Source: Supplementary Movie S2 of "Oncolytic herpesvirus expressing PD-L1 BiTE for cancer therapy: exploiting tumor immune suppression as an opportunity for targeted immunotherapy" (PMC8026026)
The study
The authors arm an oncolytic herpes simplex virus (oHSV-1, G207 backbone) with a bispecific T cell engager (BiTE) that binds PD-L1 and CD3ε, and test it on human tumour cells, macrophages and T cells.

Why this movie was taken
It is the unarmed-virus condition, set beside uninfected and BiTE-virus cultures. DLD-1 colorectal carcinoma cells (unlabelled, brightfield), human monocyte-derived M2-like macrophages (red, CellTrace Far-Red) and autologous CD3+ T cells (blue, CellTrace Violet, added 3 h after infection) are cultured with parental oHSV-1 at MOI 1. Green is NucView 530 caspase-3 substrate, reporting apoptosis; it is not the viral EGFP. Single panel, 10x objective, one image per 15 min. Four days are stated, but 232 frames at that interval make about 58 h; no clock is printed. The scale bar is unlabelled; the related figure gives 1 mm, which looks too large for these cells.

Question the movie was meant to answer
What happens to each of the three cell types over time, and does caspase-3 signal appear, when and in which cells?

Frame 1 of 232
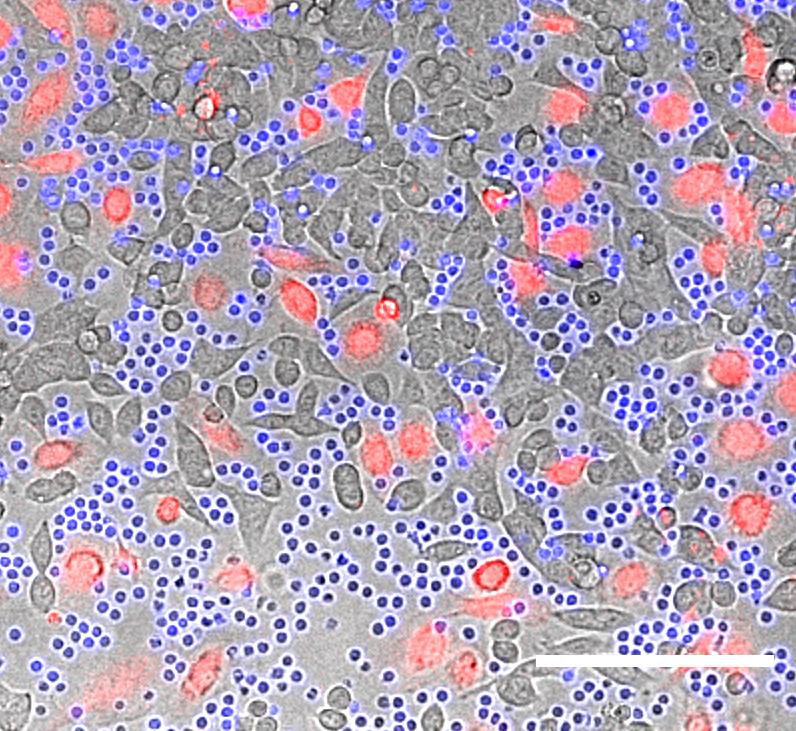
This culture rebuilds a small piece of tumour tissue: DLD-1 carcinoma cells, M2-like macrophages and T cells from the macrophages' donor, exposed to what is probably the parental oHSV-1. In other work, HSV-1 enters epithelial cells, replicates in the nucleus, rounds and lyses the host and spreads to its neighbours, while G207's deletions favour growth in tumour cells. This virus encodes no engager, so nothing it makes should bridge CD3 on T cells to PD-L1 on macrophages or tumour cells. The movie therefore asks how much death comes from infection and from any unaided T cell response, with NucView reporting where caspase-3 becomes active.

At the start the system looks largely healthy. DLD-1 cells adhere in flattened, cohesive islands, with some single spindle or rounded cells at the edges, and show no clear infection damage. Macrophages, marked by Far-Red, are large and spread among them. The Violet-labelled T cells are small, round and mostly separate, as expected of resting lymphocytes. They have settled in the gaps and beside macrophages, but contact alone does not show recognition. No clear caspase-3 signal is visible. A few bright, shrunken cells are probably dead already, and Violet overlapping some macrophages could be engulfed debris or T cells lying on top.

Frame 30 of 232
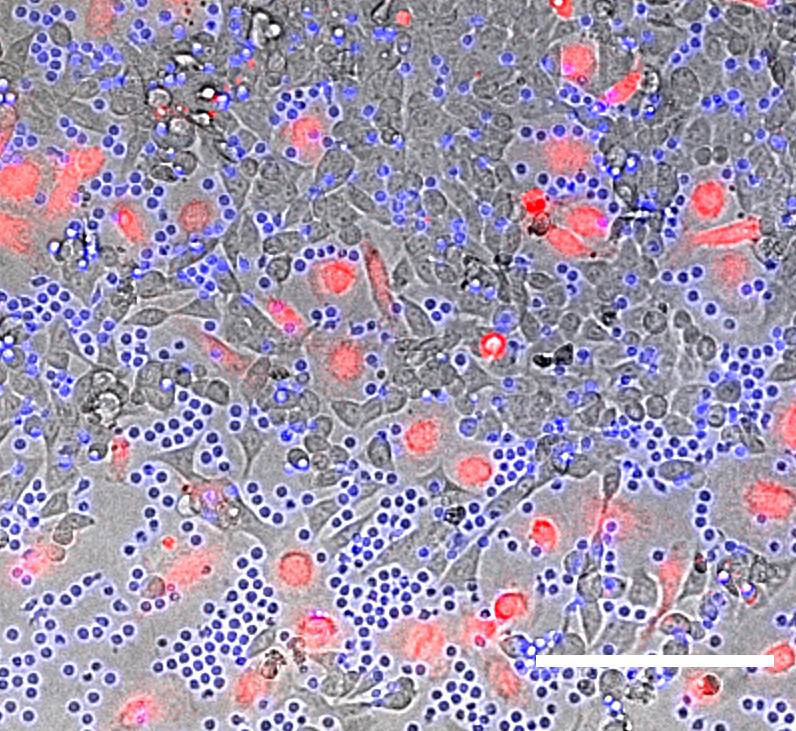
Over about seven hours, the DLD-1 layer keeps spreading and becomes more crowded, probably by division and migration, so infection has not yet stopped most tumour cells. The cells still cohere, though more look narrow or angular, and a few have rounded or shrunk into dark bodies. That scattered damage could be early cytopathic effect or ordinary culture loss. In other work, oHSV-1 needs many hours to complete a replication cycle, so a quiet phase fits.

Caspase-3 stays almost silent. NucView appears faintly in one rounded, tumour-sized, Violet-negative cell within the layer for about an hour (frames 8 to 13), as the cell turns dark and lobed, and then it fades. That is probably one apoptotic DLD-1 cell, and it shows the reporter can mark a tumour cell briefly. The other dark bodies died without detectable caspase-3 activity, or lit up too briefly or weakly to catch.

Macrophages crawl and switch between spread and elongated shapes; one or two compact, intensely Far-Red cells are probably dying or loaded with debris. T cells stay small and round, gathering as loose single layers without enlarging, which gives no sign of activation.

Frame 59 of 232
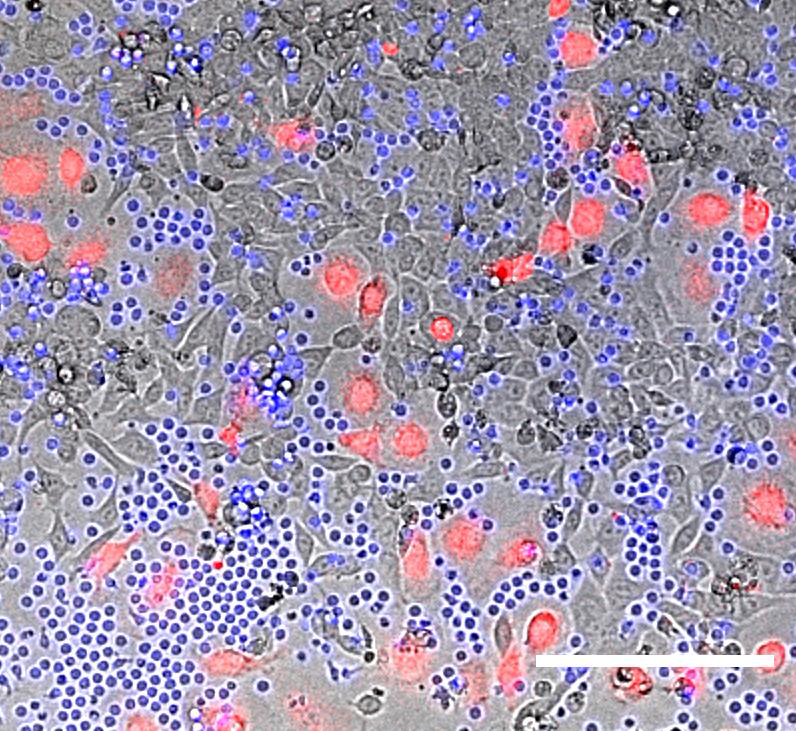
Infection damage is probably starting to show among the DLD-1 cells by about 14.5 h of imaging, but the layer as a whole survives. Dark, rounded and shrunken tumour cells become more common, singly and in small groups, while their neighbours stay flat and joined. Patchy loss fits virus killing the first infected cells, though crowding could add to it. NucView shows no clear signal in these bodies, so this death is either caspase-3-independent or not yet detectable. HSV-1 is known to encode inhibitors of apoptosis that delay cell death while the virus replicates (PMC3185536). The one faint signal lies on a Violet-labelled, T cell-sized body over the tumour layer from about frame 49, possibly the first T cell to activate caspase-3.

Macrophages stay numerous, crawling and reshaping; one long cell shortens within about an hour. A compact, intensely Far-Red cell I suspected of dying keeps changing shape, so it may be a live, debris-loaded macrophage.

Most T cells remain small and round, packed into a wider sheet in the tumour-free gap. Some join debris in raised clumps, several beside macrophages. These clumps shift or loosen, suggesting adhesion or debris-gathering more than sustained activation.

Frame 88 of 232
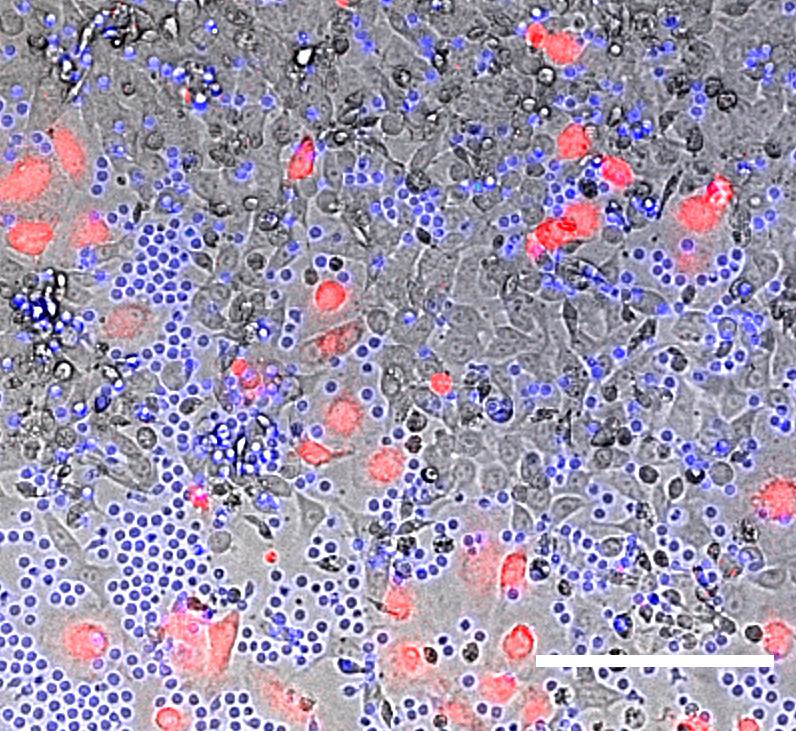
Tumour cell damage is accumulating slowly by about 22 h of imaging, without collapse of the DLD-1 layer. More cells are rounded, dark or granular, especially along the lower edge, while many inside the island remain flat and joined, some broader than before, perhaps spreading into space left by neighbours. This scattered pattern suits asynchronous infection, though crowding and ordinary death remain possible.

NucView now marks one T cell-sized body carrying Violet among the T cells over the tumour layer, brighter from about frame 62 and still there at this frame. Its size and label make an apoptotic T cell likely, with labelled debris the alternative. A second, fainter one appears at times on the far side of the layer. The rounded DLD-1 cells stay caspase-3-negative, so the first lasting caspase-3 signal is not in the tumour.

Macrophages remain motile: two compact, intensely Far-Red cells elongate, round up, then gather against a larger macrophage, which could be clustering or the start of engulfment. Another stays small and round throughout, so it may be dying.

T cells are still mostly small and evenly spaced, without obvious enlargement. Some mixed clumps persist for hours and become denser, so they are less transient than I suggested, but they still do not establish activation.

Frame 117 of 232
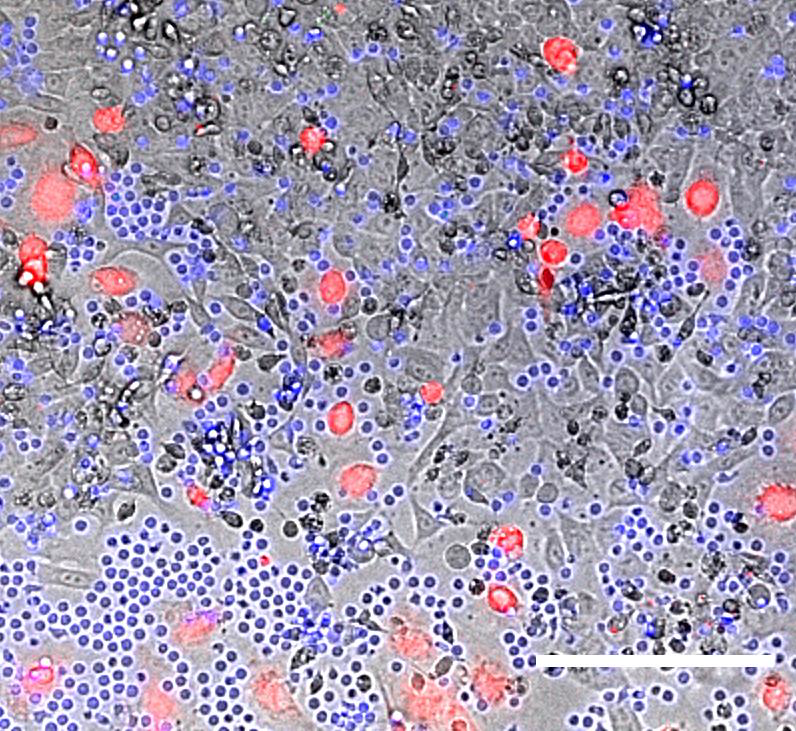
DLD-1 damage becomes more widespread by about 29 h, yet the layer still holds on. Rounded, dark and granular cells now lie throughout the lower and central part of the island, with bare ground between them, while the upper layer is still dense. Survivors beside these gaps look broader or spindle-shaped, as if spreading into space their neighbours gave up. This fits continuing rounds of infection and lysis, although no viral signal confirms it.

NucView adds little: the Violet-labelled body among the T cells is still positive, shifting only slightly over these seven hours, so it has not been cleared by a macrophage. A new spot is just appearing at the upper edge of the tumour layer. Most dying tumour cells still show no detectable caspase-3 activity.

Macrophages keep crawling and reshaping, and one is now pressed against bright debris. Violet stays with a macrophage near the T cell sheet for hours, which suggests engulfed T cell material, though overlap remains possible. The small, round macrophage I thought might be dying changes outline slightly, weakening that reading.

Most T cells stay small and round. Their mixed clumps regroup beside damaged tumour cells, without clear enlargement or a local burst of killing.

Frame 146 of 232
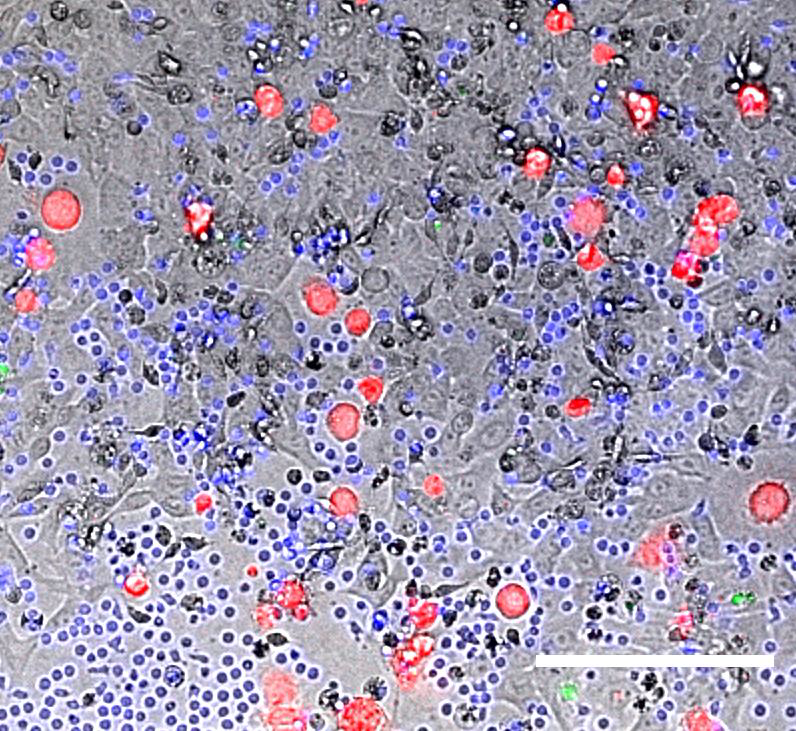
Caspase-3 death is becoming clearer, but remains rare beside the many dark DLD-1 bodies, which have stopped multiplying after their earlier rise. NucView stays on one body at the upper tumour edge for about four hours, and by about 36 h it marks several small, isolated bodies, some among damaged tumour cells near the lower layer and one beside a debris-laden macrophage; most appear during the last few hours. Some may be late-apoptotic tumour cells or fragments, but T cell debris is possible. Most dark, rounded tumour cells still lack signal, and flat, joined survivors persist, so most tumour loss so far leaves no detectable caspase-3 activity.

Macrophages are the most active cells. Many turn compact and strongly Far-Red, and several carry bright debris or overlap Violet; NucView shows briefly inside the upper macrophage group near frames 128 and 139, perhaps a first sign of engulfment. The large clump beneath that group breaks up, while macrophages gather on another clump that shifts toward the T cell sheet, suggesting they pull debris apart. A few become large, smooth discs, perhaps a resting shape or early injury.

T cells stay small. Their sheet in the gap holds until about frame 132, then loosens and loses roughly a fifth of its cells, without visible enlargement or an attack on tumour cells.

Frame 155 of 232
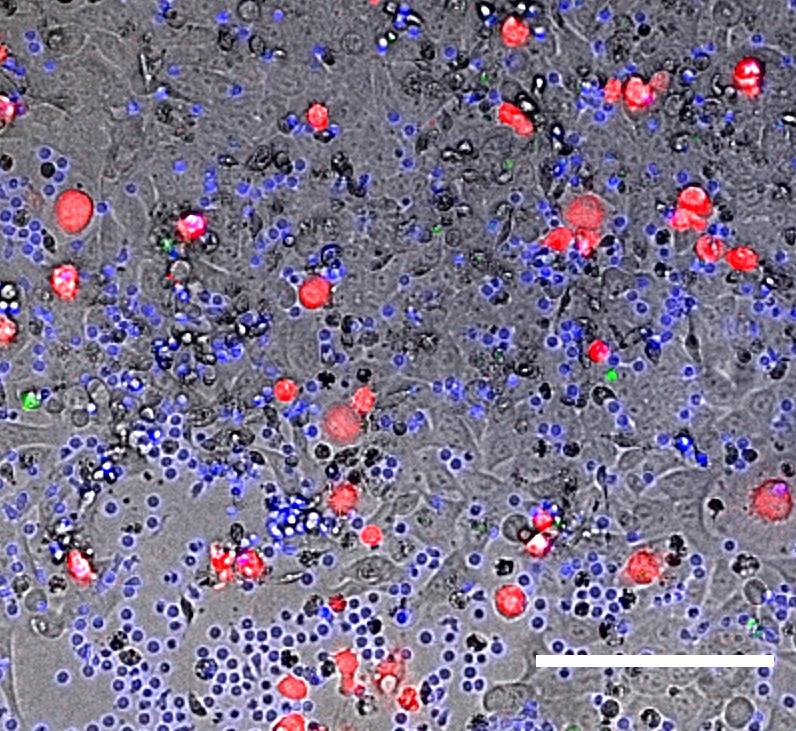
Caspase-3 death continues one cell at a time, and by about 38.5 h it still accounts for little of the tumour damage. One small body beneath a compact macrophage goes from faint to strongly NucView-positive over roughly the last hour, consistent with newly active caspase-3, though its cell type is unclear. The signal at the tumour layer's left edge persists, while one near the lower edge is no longer clear. Dark, rounded DLD-1 cells remain mostly NucView-negative, and broad, joined survivors persist, so there is no abrupt wave of lysis.

Macrophages in the upper group separate and regroup within one or two frames, with Violet material repeatedly among them. That points to live cells making brief contacts around T cells or debris, rather than stable fusion.

Beside the tumour-free gap, loose Violet-labelled T cells and debris condense into a tight clump next to a macrophage over about an hour. The nearby sheet thins and shifts, perhaps by passive drift. Without enlargement or caspase-3 signal in neighbouring tumour cells, this clustering does not establish activation.

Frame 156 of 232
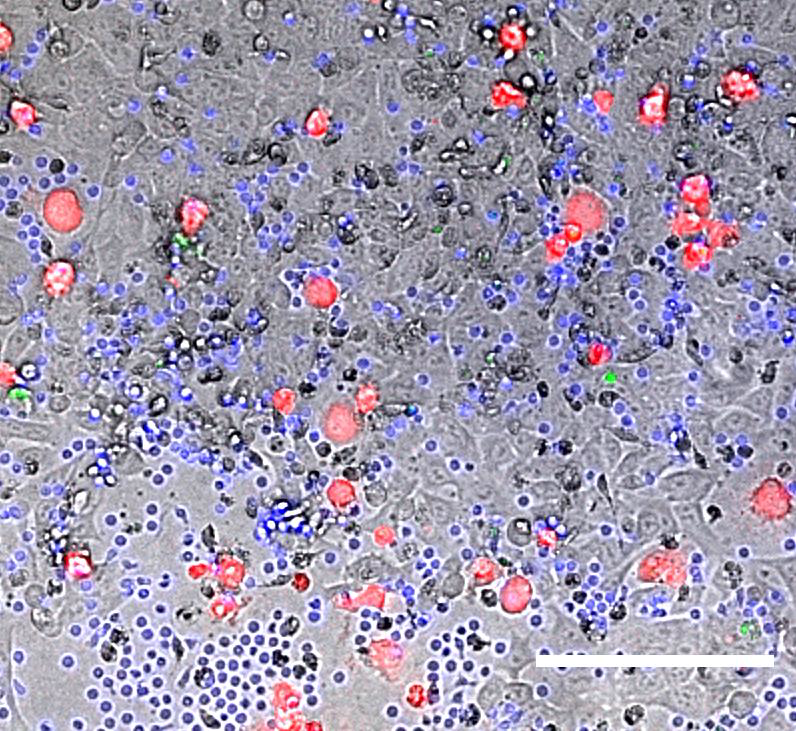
Macrophages dominate this single interval, nominally 15 minutes, while tumour loss shows no new step. In the upper group, two compact macrophages close in on the neighbouring pair to form a looser four-cell cluster with Violet material along its edges. One of them flattens and shows a dark inclusion. Such fast regrouping needs an active cytoskeleton, so compact, strongly Far-Red shapes here are not a sign of death. The large, smooth macrophages barely move or reshape, so they are probably a less motile state, though injury remains possible.

The NucView-positive body beneath the small macrophage stays bright and isolated, and the macrophage has not taken it up. The signal beside the debris-laden macrophage spreads over several fragments, perhaps an apoptotic cell breaking apart. Faint yellowish specks inside two clustered macrophages could be engulfed caspase-3-positive material, but one frame cannot exclude overlap.

T cells remain small, and their clump beside the tumour-free gap persists. Most damaged DLD-1 cells still lack NucView.

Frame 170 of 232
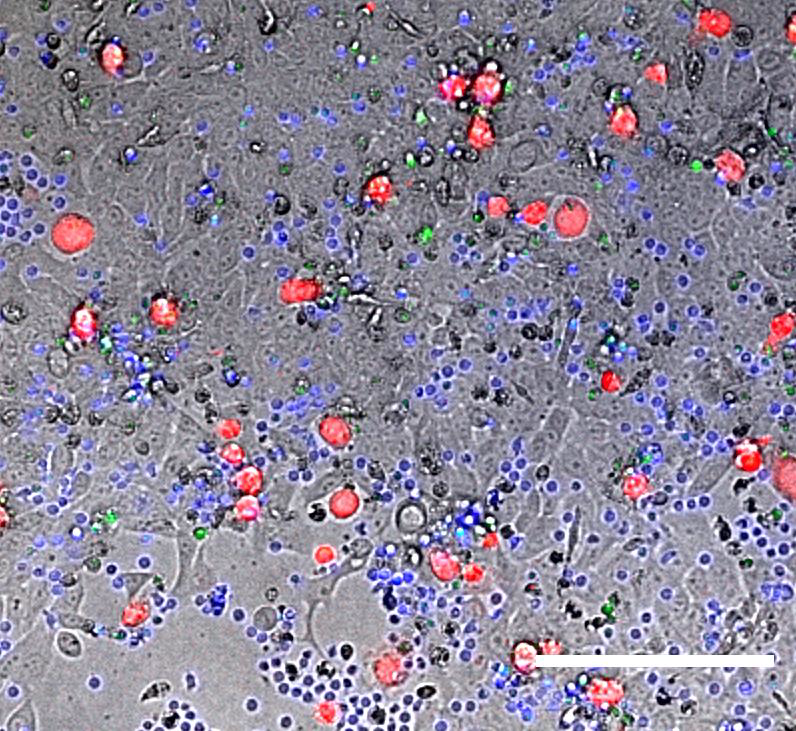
Caspase-3 activation is now spreading: by about 42 h, NucView marks many small, scattered bodies, mostly over the upper and central tumour layer. The number climbs from about 20 to nearly 80 in the last two and a half hours, most steeply in the final hour. Many overlap Violet, so they are probably dying T cells or their debris, while dim signal in dark, shrunken bodies could be dying tumour cells. Some tumour damage may thus become NucView-positive only late, as expected if viral inhibitors delay apoptosis (PMC3185536).

Macrophages converge on the bare gap from about frame 158, crowd into a large mass around T cells, dark bodies and NucView-positive fragments, and disperse by frame 167. T cells in and around the gap fall from about 120 to 50 over these hours. Uptake by macrophages may account for some of this, but cells can also be dragged or drift away. Macrophages in the upper groups repeatedly show yellowish NucView material inside their outlines, strengthening the case for engulfment. Their four-cell cluster gains neighbours, then breaks up. One large, smooth macrophage frays at its edge, then rounds again, so it still reshapes.

The remaining T cells stay small. Broad DLD-1 cells remain joined, some stretching thin processes along the emptied gap, so tumour collapse has not occurred.

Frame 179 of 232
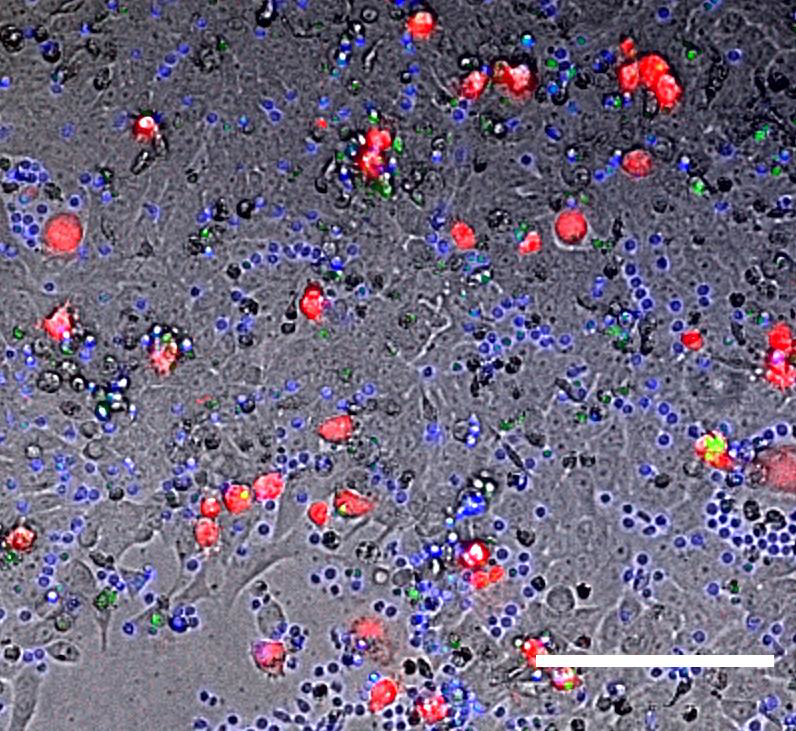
Macrophages now appear to take up some of the caspase-3-positive debris, though most of it still lies free. By about 44.5 h, several carry NucView inside their outlines. One upper macrophage lies beside a bright apoptotic body, becomes speckled with NucView within about an hour, then is ringed by Violet and NucView-positive fragments, a sequence that suggests uptake. Near the right-hand T cell sheet, another keeps a strong, lobed NucView patch while it moves and separates from neighbours. That is probably engulfed cargo, but because NucView binds DNA, the macrophage's own apoptotic nucleus is possible. Elsewhere the signal inside a macrophage fades within about half an hour while the cell stays motile, favouring digestion, a focus shift or overlap over its death.

Free NucView-positive bodies remain small and scattered, at a nearly steady number, with no new wave. DLD-1 cells stay joined, though the thin processes looping around the bare gap have gone, probably by retraction. T cells remain small; their central clump shrinks around a macrophage, while the right-hand sheet packs more tightly, without visible tumour attack.

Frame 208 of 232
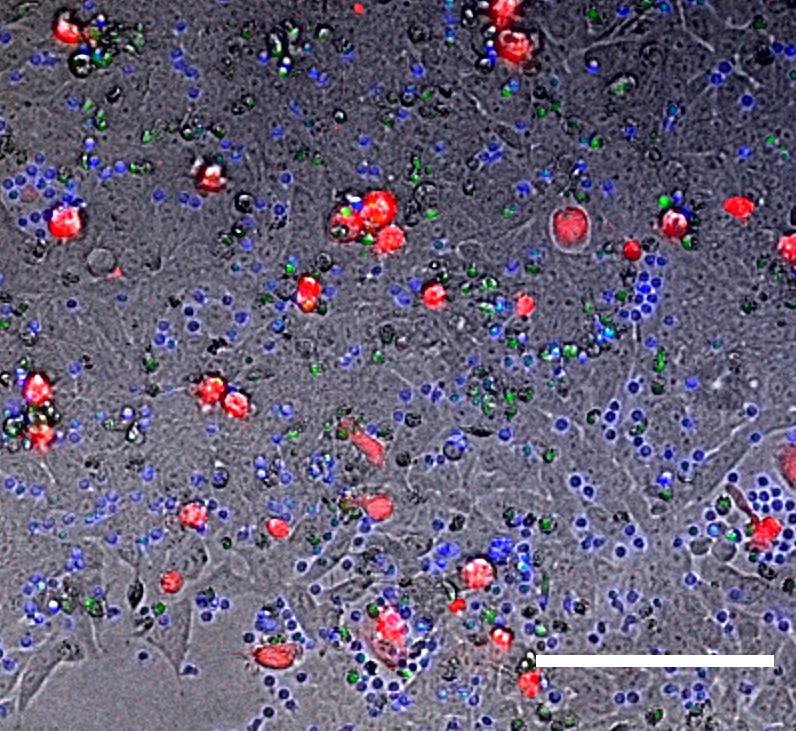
Caspase-3-positive remains hold nearly steady until about 49 h, then begin a second rise while much of the DLD-1 layer survives. By about 52 h, NucView marks over 100 small bodies, up from about 75, across the upper and central layer. A chain of mixed Violet and NucView signal among the T cells probably includes apoptotic T cells, but tumour fragments may contribute. Broad DLD-1 cells stay joined and some at the gap's edge stretch long processes, so virus and T cells together have not cleared the tumour.

Macrophages remain mobile. The one beside the right-hand T cell sheet, if it is the same cell, loses its lobed NucView patch within about an hour and a quarter, shows NucView again around frames 192 to 196, and has cleared it by about frame 200, then extends a process. A signal that comes and goes in a motile cell favours repeated engulfment and digestion over its own apoptosis. A smooth, disc-like macrophage at the left elongates, then rounds up again, so that shape is reversible there; the central disc barely moves.

T cells pack beside the central disc and partly loosen within hours, while others surround a flat macrophage near the gap. They stay small, and these contacts bring no clear local killing.

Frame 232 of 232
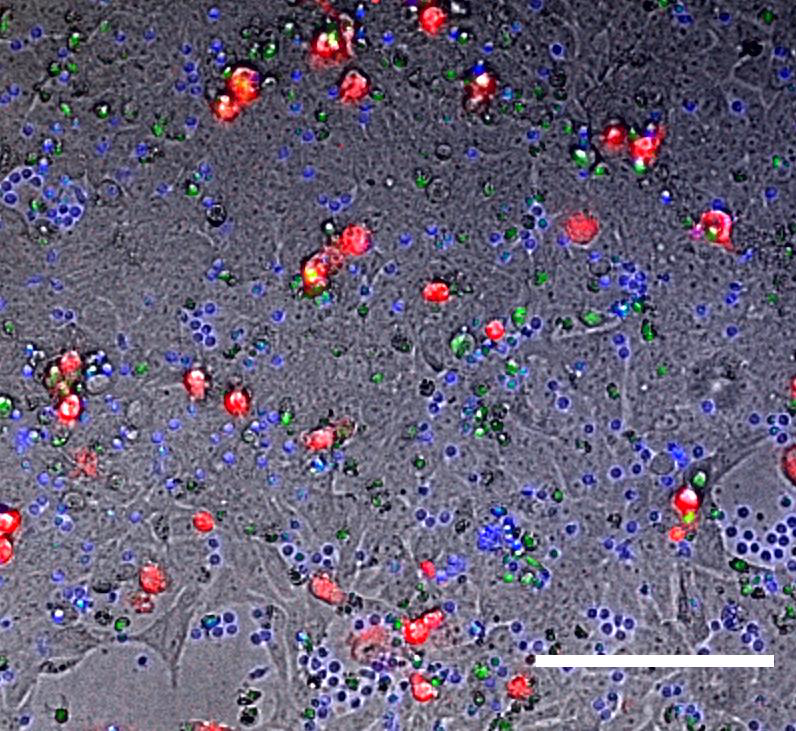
The culture ends, at about 58 h, with slow death and active clean-up, without tumour clearance. Caspase-3-positive bodies rise further for about two hours, to roughly 120 to 130, then level off, still scattered and without a sudden late burst. One swollen, Violet-negative NucView body right of centre, larger than a T cell, persists for roughly five hours and is probably an apoptotic tumour cell. DLD-1 cells still cover most of the field and stretch in smooth arcs around the bare gaps, so their adhesion and tension survive.

Macrophages still travel and regroup. The upper cluster breaks apart, and several members carry NucView inside their outlines; one macrophage below it gains this signal over hours, then stretches toward a neighbour. Another leaves the right-hand T cell sheet and ends beside a NucView body at the tumour edge. Engulfed cargo remains likelier than their own death. The central disc dims and loses its sharp edge, perhaps by flattening, injury or focus.

T cells stay small; that sheet persists without the macrophage. A Violet clump persists beside NucView fragments, probably including dying T cells, but shows no clear tumour attack. The companion culture that is presumably uninfected shows almost no NucView at this age, so infection probably drives much of the caspase-3 death here, though not necessarily inside infected cells.

